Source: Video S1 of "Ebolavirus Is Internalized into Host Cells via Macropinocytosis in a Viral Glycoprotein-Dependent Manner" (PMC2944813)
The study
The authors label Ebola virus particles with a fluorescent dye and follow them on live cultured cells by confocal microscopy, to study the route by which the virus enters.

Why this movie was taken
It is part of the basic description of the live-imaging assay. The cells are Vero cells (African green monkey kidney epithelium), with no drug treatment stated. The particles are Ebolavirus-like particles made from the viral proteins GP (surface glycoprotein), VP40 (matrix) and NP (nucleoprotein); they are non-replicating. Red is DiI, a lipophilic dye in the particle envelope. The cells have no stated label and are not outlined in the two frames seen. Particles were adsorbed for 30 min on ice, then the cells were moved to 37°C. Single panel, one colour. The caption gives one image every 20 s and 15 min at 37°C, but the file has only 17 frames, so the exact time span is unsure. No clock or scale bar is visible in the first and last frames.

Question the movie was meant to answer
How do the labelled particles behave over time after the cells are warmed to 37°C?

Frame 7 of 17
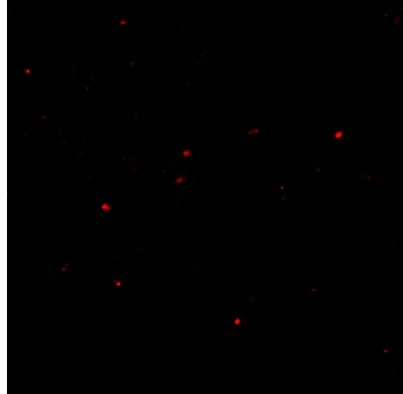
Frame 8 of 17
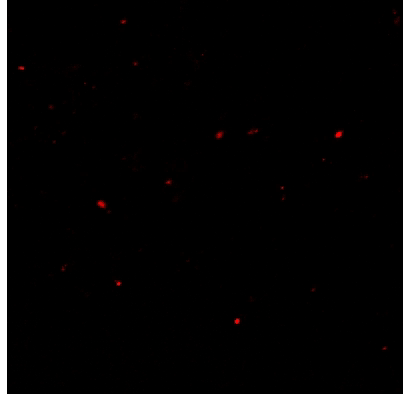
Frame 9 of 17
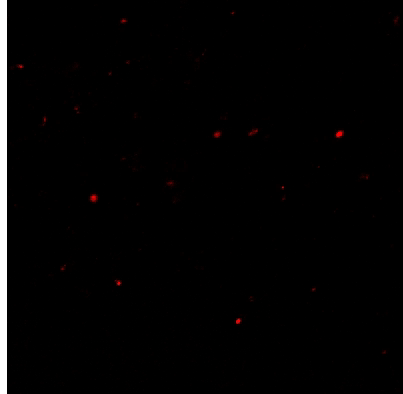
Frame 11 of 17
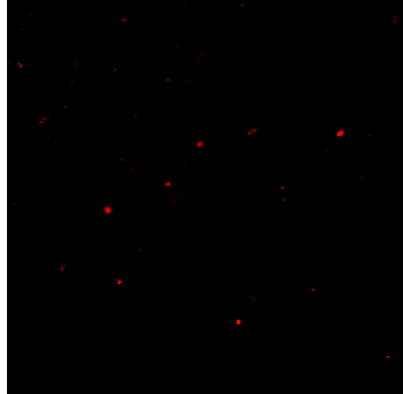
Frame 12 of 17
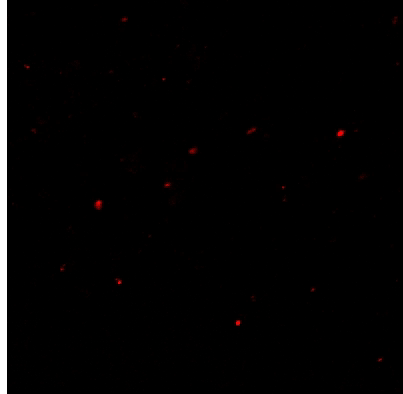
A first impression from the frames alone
The smaller cargo leaves in large leaps but returns slowly over many steps. Seen in frames: after its long run in 7-8 and a pause in 9, the particle returns in the same general direction for six successive steps (9-15). It then recovers most of that distance in only two outward steps (15-17). The outward steps 7-8, 15-16 and 16-17 are all longer than any return step in 9-15. The summary records the shared line but not this difference in speed by direction. Inference: a polar track could cause it, with a different motor in each direction. A straight line with a slow steady return also resembles surfing along a filopodium, where actin flow carries a particle back and looser attachment allows outward jumps. Established knowledge: several viruses surf filopodia before uptake, so straightness alone does not imply a vesicle on a microtubule. One particle is involved, and a swap with its neighbour around 14-16 is possible.

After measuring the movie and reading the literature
Virus particle jumps out, returns in smaller steps
In the last two thirds of the movie one labelled Ebola virus-like particle makes three large jumps one way along a straight 15-micrometre line and eight smaller steps back, and one other bright spot in the same field does likewise, but earlier frames and the paper's other movies do not show it, so a real difference in speed by direction is unproven.

What counts against the claim comes first. Over all 16 steps the particle's outward and inward moves do not differ in length (p = 0.18 to 0.37): in frames 2-6 it crept outward in small steps. None of eight two-way tracks in three other movies shows the asymmetry over its whole length; one reaches p = 0.05 when the best window is chosen. Those tracks were linked automatically, so this null is weak.

Within the frames the reader named, the description holds. From frame 6 to 17, 3 of 3 outward steps (27-38 pixels) exceed 8 of 8 inward steps (2-23 pixels), even with the inward step 6-7 that the reader left out. Allowing for the choice of window, p = 0.07. The left bright spot, also shuttling, does the same in the same frames (3 of 3 against 8 of 8, corrected p = 0.05), with its jumps at other times. So 2 of 2 bright shuttling spots in this one field lean this way. That is suggestive, but it is one cell and a post-hoc window, and the left spot may be a turning cluster.

The track is real. All positions fall on one line of about 15 micrometres. A swap with the neighbour is disfavoured by shape and by all 16 transitions, though dimming at frames 12-13 means brightness alone could not settle it. Well-tracked fixed spots move at most 2 pixels per frame.

Surfing is unlikely. Figure S2A shows this field with the cell outlined, and the track lies mid-cell. Surfing viruses were reported to keep a constant speed on any one protrusion; here the return steps vary more than threefold. Matching the 10-minute still to frame 13 suggests about 50 s per frame, my estimate. The return would then average 3 micrometres per minute, so speed alone does not exclude surfing.

The best reading is two-way vesicle transport with pauses, sampled too slowly to measure speed. About 60% of Ebola VLPs carry the macropinosome marker SNX5 by 10 minutes (Figure 3B), and VLPs without GP make no such runs. Vesicle, microtubule and motors are untested here: S1 shows only the particle dye.

Two-way viral transport is known. In the nearest paper I opened, adenovirus moves both ways with nearly equal speeds; vesicles with dynein and kinesin reverse unaided. In what I read, the source paper reports migration and displacement but no tracks or speeds. What would be new is only the asymmetry. Imaging at about one frame per second, with tubulin and actin marked, would decide it.

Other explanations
(a) Real direction dependence (different motors or duty cycle on a polar track): 22%. For: 2 of 2 bright shuttling spots in S1 have all three big steps one way in frames 6-17 (mobile window-corrected p=0.07; left spot 13.7, 23.8, 13.0 v 1.5-11.1 px, p=0.05), at different times, so not one shared jolt. Against: mobile whole-track p 0.18-0.37, left 0.09; slow outward frames 2-6; whole-track test 0 of 8 elsewhere. The left spot is confined to about 24 px and changes outline, so may be a cluster turning. (b) Surfing on actin flow: 6%. For: straight line; at 50 s the return is about 3 um/min, within the 1-5 um/min quoted for actin flow in PMC2518865. Against: there speed on one protrusion is constant, here 3.4-fold variable; track is mid-cell, roughly 16 um from the nearest drawn edge (my estimate); outward jumps of 5-7 um. A dorsal or retraction fibre is not excluded. (c) Swap or linking error: 4%; disfavoured at 16 of 16 transitions. (d) Uneven frame intervals: 3%; no link to drift, and the two spots jump at different times.

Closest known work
Nearest, PMC3185697 (opened): incoming adenovirus moves on microtubules both toward and away from the nucleus, median speeds nearly equal (726 v 709 nm/s); same two-way transport, but a cytosolic naked capsid imaged at 25 Hz, no asymmetry. PMC10662051 (opened): vesicles with dynein plus kinesin-3 run, pause and reverse in vitro; single-motor speeds differ (1.46 v 0.80 um/s). PMC5923460 (opened): review of virion speeds on microtubules and filopodial drift; lists the source paper. PMC2518865 (opened): HPV16 surfing, constant 2.2 um/min toward the cell body. PMC2940741 (opened in passages): companion Ebola uptake paper, passages returned show no motility data. PMC4014599 (not opened; abstract): polyomavirus two-way saltatory motion. Left as new: only the direction-dependent step size of entering Ebola VLPs, unproven; seven searches found no measurement of it.

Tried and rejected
Swap at 14-16. Stage drift. Irregular frame gaps. Shared flow with the left spot (step correlations p>0.2, magnitude rho 0.04). My first draft said step 6-7 breaks the rule; it does not, it is shorter than every outward jump after frame 6. Automatic linking loses the 37-px steps in S1 at a 25-px radius, so S1 uses hand-checked positions, and fast runs or mislinks in S3, S5 and S7 may hide a repeat; a null there is weak. A check returned nothing and was rerun as 27.

